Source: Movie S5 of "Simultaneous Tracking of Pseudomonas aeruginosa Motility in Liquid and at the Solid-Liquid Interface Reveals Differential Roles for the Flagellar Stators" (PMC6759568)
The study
The authors build a microscope combining 3D digital holographic microscopy in the bulk liquid with 2D differential interference contrast (DIC) or total internal reflectance imaging at the glass. They use it to compare the movement of wild-type cells and mutants lacking one or both flagellar stators, MotAB and MotCD. P. aeruginosa is a rod-shaped bacterium with a single polar flagellum.

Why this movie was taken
It is part of the basic description of how individual cells behave at the glass surface. It is a single DIC panel with no stain or fluorescent marker; bright and dark regions reflect refractive index differences. The general protocol uses log-phase PAO1 in LB at 37°C, in a chamber about 100 µm deep between two coverslips. The caption does not state the strain or genotype; it may be wild type, but this is unsure. The printed clock runs from 0.000 to 7.176 s over 300 frames, about 24 ms apart. Scale bar 3 µm.

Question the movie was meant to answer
How do the position, orientation and outline of a cell at the glass surface behave over several seconds?

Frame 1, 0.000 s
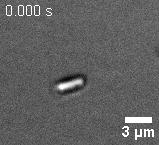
A single *P. aeruginosa* rod lies at the glass, and the question is how firmly the surface holds it. The cell normally swims by rotating one helical flagellum at a pole. Its motor is driven by ions flowing through two sets of stators, MotAB and MotCD, and switching rotation direction lets the cell reverse. From other work, both stator sets can power swimming, while MotCD matters most for swarming across surfaces. Near glass, a cell may swim past, be tethered by its flagellum or one pole and spin, or lie down along its side; type IV pili can also pull it along by retracting. Each state constrains position, orientation and outline differently, which is what a few seconds of tracking can separate.

Here the rod lies roughly parallel to the glass, since its whole length of just under 3 µm, typical of a log-phase cell, is sharply outlined by its higher refractive index. One pole looks brighter than the other, perhaps because the body tilts slightly, though DIC shading could do the same. The flagellum and pili are too thin to resolve here, so I cannot tell which pole carries the motor. One still also cannot show whether the cell is attached or only passing, and the genotype is unstated.

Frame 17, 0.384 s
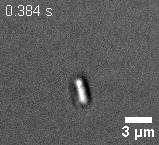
The cell is attached near one pole and pivoting there. Its free pole sweeps a quarter turn, about 3.5 µm of arc, while the other pole shifts only about 0.4 µm. A swimmer passing by would carry both poles along, and a cell glued along its side could not turn. The rod keeps nearly its full length, so the motion stays close to the plane of the glass.

The turn runs in one direction, counterclockwise as viewed, at an average of roughly 0.6–0.7 revolutions per second. By my rough estimate, Brownian rotation of a rod held at one end would give only about 15–20° in this time, so the flagellar motor probably supplies the torque. Either the stuck flagellum turns the body, or a free flagellum at the other pole pushes it around an adhesive anchor. Speed rises from about 0.5 to 0.7 revolutions per second, but thermal jostling alone could make the turning this uneven.

The brighter pole at the start was the free one, yet by 0.384 s the anchored pole is brighter. DIC shading changes with heading and could do this. The free pole does broaden briefly around 0.25 s while the anchored one stays narrow, so a slight lift of that end remains possible.

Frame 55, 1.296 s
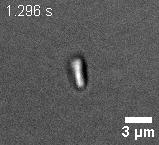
The cell keeps spinning about its polar anchor in the same counterclockwise sense, completing half a turn in 0.91 s (about 0.53 revolutions per second). No sustained reversal occurs; the heading slips back by no more than about 4° between successive images. Most of the turn runs near 0.6 revolutions per second, with slower stretches near 0.35 around 0.65 s and 0.95 s, which brief thermal jostling, drag or wall contact could each cause. Such sustained one-way turning strengthens the case for flagellar torque over Brownian motion, though it still does not show which pole carries the motor. The held tip shifts about 0.6 µm between opposite headings, as expected if the pivot lies roughly a quarter of a micrometre in from it.

The free pole now looks less well focused than the anchored one: from about 1.15 s it grows broad, and at first dim, while the anchored end stays narrow. The rod's axis lies almost as it did at 0.384 s but points the other way, and a flat, symmetric rod would look the same in both. The two poles therefore probably differ in height, with the free one farther from the glass. Whether it is rising now, or was raised before and only shows at this heading in DIC, I cannot tell.

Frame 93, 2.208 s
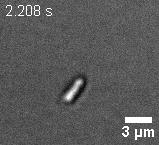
The cell keeps turning counterclockwise about its polar anchor, but less evenly: about 135° in 0.91 s, averaging near 0.41 revolutions per second. It starts at about 0.6, falls to roughly 0.25 between 1.6 and 1.9 s with one backward slip of about 6°, then climbs back to about 0.4–0.5. No sustained reversal occurs, so the attachment holds and the drive seems to persist. The anchored tip still moves only about half a micrometre, as expected if the pivot lies just inside it.

The slowdown need not mean that the motor weakened. Over a few tenths of a second, Brownian rotation of a rod this size is large enough to cancel a good part of such a slow drive. Transient sticking, a flagellum touching the wall, or a dip in motor output remain possible, and this single stretch cannot separate them.

The free pole narrows again by about 1.44 s and stays narrow through the slowdown, so no visible focus change accompanies it. It broadens a little once more near 2.2 s, when the cell points almost opposite to its earlier hazy heading. That fits a free pole raised in both directions, with DIC showing it best when the rod lies along this axis, more readily than a pole that lifted and then dropped.

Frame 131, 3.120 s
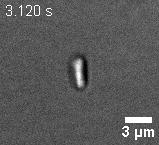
The cell's rotation appears to have recovered: the body turns about 220° counterclockwise in 0.91 s, averaging roughly 0.67 revolutions per second, with no reversal. It starts near 0.75, drops to about 0.2 between 2.57 and 2.74 s, then climbs to roughly 0.9 in the last step. The anchored tip stays within about 0.6 µm, so the attachment still behaves as a swivel.

The free pole turns dim and broad again as the cell comes back to nearly the same heading it had at 1.296 s, a full revolution ago. It was narrower at 2.352 s, pointing the opposite way, though it had been moderately broad just before that. The anchored pole never broadens as much. A free pole that stays farther from the glass would explain both passes; a tilted rotation axis, lifting it more on one side of the orbit, could add to the stronger one. The rod looks slightly longer, not shorter, on the strongly hazy side, so shortening gives no support for extra tilt there.

The brief slowdown comes when the free pole is well focused, and the surge runs into the hazy phase. Lower wall drag could therefore contribute, but the earlier hazy pass brought no comparable speed-up, so varying motor torque, contact or thermal jostling remains possible.

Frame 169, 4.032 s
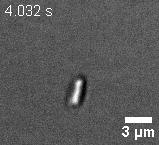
The cell's rotation stalls, then resumes counterclockwise around the same polar anchor. Its heading barely changes from 3.12 to 3.26 s, with backward slips of up to about 7° and a net shift of only a few degrees, too small to call a motor reversal. It then jumps ahead at about 0.75–0.8 revolutions per second, slows to about 0.25 near 3.65 s, and recovers to about 0.65. The average is about 0.5, so the fast rotation before the stall was short-lived.

The free pole is broad throughout the stall, hence probably clear of the glass, so friction at that tip is an unlikely cause. A motor pause, a brief reversal, snagging at the anchor, or a chance Brownian push against the drive could each explain 0.14 s without progress. The later slowdown comes near the heading of the 1.6–1.9 s slowdown, but the stall has no clear counterpart one turn earlier, so resistance fixed to heading is not established.

The free pole sharpens again by 3.43 s, then broadens more weakly near 4.0 s as the cell points almost the opposite way. The haze therefore comes twice in this turn, unequally, as expected if the free pole is always the higher one and DIC shows it best along one axis. The anchored tip moves about 0.65 µm, still consistent with a pivot just inside it.

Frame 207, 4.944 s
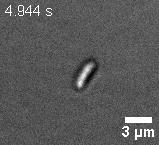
The cell keeps turning counterclockwise about its polar anchor, covering about 165° in 0.91 s (near 0.5 revolutions per second), so the attachment still works as a swivel and the drive persists. This is one of its steadier stretches: about 0.25–0.3 revolutions per second up to 4.18 s, then near 0.6 until about 4.6 s and 0.5 afterwards. The heading slips back by at most about 5° between images, with no reversal.

The early slowdown weakens the idea that resistance is fixed to heading, because the cell passed this orientation about one turn earlier, just after 2.2 s, at roughly 0.7. Thermal jostling, brief snagging of the tether or pole, or fluctuating motor torque fits better than one fixed obstacle.

The free pole is moderately broad until about 4.1 s, narrows through the middle of the interval, and is dimming again by 4.94 s as it nears the heading of its strongest haze. The whole body also dims here, so DIC shading contributes. Both observations fit a free pole that sits above the anchored one around the orbit, while a further rise on one side remains possible. The anchored tip shifts about 0.6 µm, again placing the pivot just inside it.

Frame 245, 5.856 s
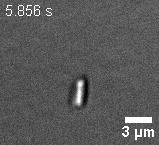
The cell briefly swings backward before its drive picks up again. Its advance falters after 5.11 s, and between 5.16 and 5.18 s the body jumps about 15° clockwise about the anchor, then regains that angle in the next 24 ms. Stuck cells of this kind show almost no such movement, and the jump is larger than I would expect from thermal jostling. The pivoting tether may have recoiled, a snag may have released, or the motor may have reversed for an instant; the movie does not report which. A smaller slip of about 9° follows near 5.45 s.

Otherwise the cell turns counterclockwise, about 200° in 0.91 s, averaging 0.6 revolutions per second. It runs near 0.5 until 5.11 s, makes almost no progress to 5.21 s, reaches about 0.8–1.0, then holds near 0.7. The swivel survives, with the anchored tip looping within about 0.7 µm.

The faltering comes near the heading of the 3.12–3.26 s stall, yet the cell now runs fast through the heading where it slowed near 1.6–1.9 and 3.65 s, so evidence for resistance set by heading stays mixed.

The free pole is broad and hazy through about 5.3 s, a third such strong pass, narrower by 5.54 s, and moderately broad again near 5.75 s on nearly the opposite heading. A free pole held above the anchored one fits both passes, with DIC shading setting how clearly it shows.

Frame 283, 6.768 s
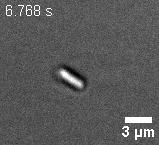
The cell makes its fastest sweep so far, about 240° counterclockwise around its polar anchor in 0.91 s (near 0.75 revolutions per second), with no reversal beyond slips of about 5°. The attachment still works as a swivel: the anchored tip stays within about 0.7 µm after nearly four turns since the start, and the centre of each turn has moved by no more than about 0.1 µm.

The speed runs at about 0.7–0.8 revolutions per second, falls to about 0.45 between 6.43 and 6.62 s as the free pole grows dim and broad, then surges to about 1.1. The cell also stalled near this heading at 3.2 s and swung back near it at 5.2 s, each time followed by a speed-up, although the first pass showed no such pause. The tether could bind there, store some twist and then release it, but that is a guess from a few passes. Fluctuating motor torque, or thermal jostling of a slowly driven body, would also give slow and fast stretches.

This is the fourth strongly hazy pass near the same heading, and weaker passes came near the opposite one. The repeats are so regular that the haze must be set by heading, probably through a raised free pole and DIC shading together, with extra lift on one side possible.

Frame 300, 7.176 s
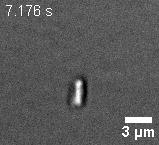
The cell ends the recording still held and still driven: it turns about 120° counterclockwise around its polar anchor in 0.41 s (about 0.8 revolutions per second). Its rate starts near 1.0, falls to about 0.45 around 7.0 s with a backward slip of about 6°, then returns to 0.8 or more. The free pole is well defined at first and broadens moderately near 7.1 s, after the dip has begun, so a focus change does not readily explain it. The cell also runs fast through roughly the heading where it slowed at 1.6–1.9 s, which again argues against a fixed obstacle.

Over 7.2 s the cell completes a little over four turns, averaging near 0.6 revolutions per second. It never reverses for long; the largest backward movement was the roughly 15° swing near 5.18 s, undone in one image. The anchored tip circles within about 0.7–0.8 µm, while the free pole's sharpness changes with heading, strongly on one side of each turn and weakly on the other, probably because that pole stays farther from the glass. This fits one-point attachment with flagellar drive, but the flagellated pole, the adhesive and the stator set at work remain unresolved.

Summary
A single *P. aeruginosa* rod stays held near one pole for the whole recording and turns about that point, as expected if its flagellar motor drives a body attached at one point. From 0 to 7.18 s it makes about 4.2 turns counterclockwise as viewed, averaging near 0.6 revolutions per second. The four full turns take about 2.0, 1.8, 1.8 and 1.3 s. By my rough estimate, Brownian motion would turn a rod this size by only about a radian in that time, so a sustained torque is needed.

The speed is uneven. The cell slows at 1.6–1.9 s, stalls at 3.12–3.26 s, falters at 5.1–5.2 s and surges past 1 revolution per second after about 6.6 s. It reverses only momentarily: near 5.18 s it swings back about 15° and recovers in one image. Its free pole turns broad and hazy near 1.3, 3.2, 5.2 and 6.6 s, and more weakly at nearly the opposite heading, while the anchored pole stays narrower. The free pole is probably farther from the glass throughout, with DIC shading deciding when it shows. The motor, flagellum and adhesive are unseen, so their arrangement is inferred.

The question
The movie answers this clearly for one cell, except for height. Position: the cell does not travel. Its pivot lies about a quarter of a micrometre in from the anchored tip and shifts by no more than about 0.1 µm from turn to turn, while that tip circles within about 0.7–0.8 µm and the free pole sweeps around it. Orientation: heading advances almost continuously, with the free pole on roughly opposite sides of the anchor at 1.296 and 4.032 s, and returns to nearly the same heading at 4.032, 5.856 and 7.176 s, one turn apart each time. Outline: the rod keeps its length to within roughly 10–15%, but the free end is blurred at 1.296 s and sharper at 0.000 s. A raised free pole is therefore likely but not measured. A tilted orbit is possible but not shown, since DIC shading also varies with heading and the rod is not shortened on the haziest side. Genotype and typicality remain unknown.

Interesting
1. The cell shows no sustained reversal for 7 s, although tethered *P. aeruginosa* in buffer at 30°C switched direction after about 1.2–1.4 s on average (PMC4817248). Attachment, motor load, or LB at 37°C might bias switching, this cell may simply switch rarely, or a free flagellum may be doing the pushing. The observation is firm at 24 ms per image, but its cause is unsure. Compare reversal intervals in many tethered and swimming cells, including chemotaxis mutants.

2. The speed fluctuates several-fold, but most of this may be thermal. The wander in heading grows as in a steady drive plus rotational diffusion of about 0.1 rad² per second, close to my estimate for a rod this size in open liquid (the wall should lower it), with no lasting speed levels and no consistent dependence on heading. Only the 15° backswing stands out. Stators joining and leaving the motor can change speed stepwise in tethered cells (PMC11633141), and snagging is possible, but I have low confidence in either here. Track longer, look for discrete speed levels, and compare Δ*motAB* and Δ*motCD* cells with a stator-less double mutant to measure the passive jitter.

3. The free pole looks hazier than the anchored one on both sides of the orbit, most on one side. A tether set off the pole's axis could hold the body tilted; I am moderately confident that the free pole is raised, less so of any change in height during a turn. Measure height by holography or total internal reflectance, label the flagellum and pili, and test pilus-deficient cells.

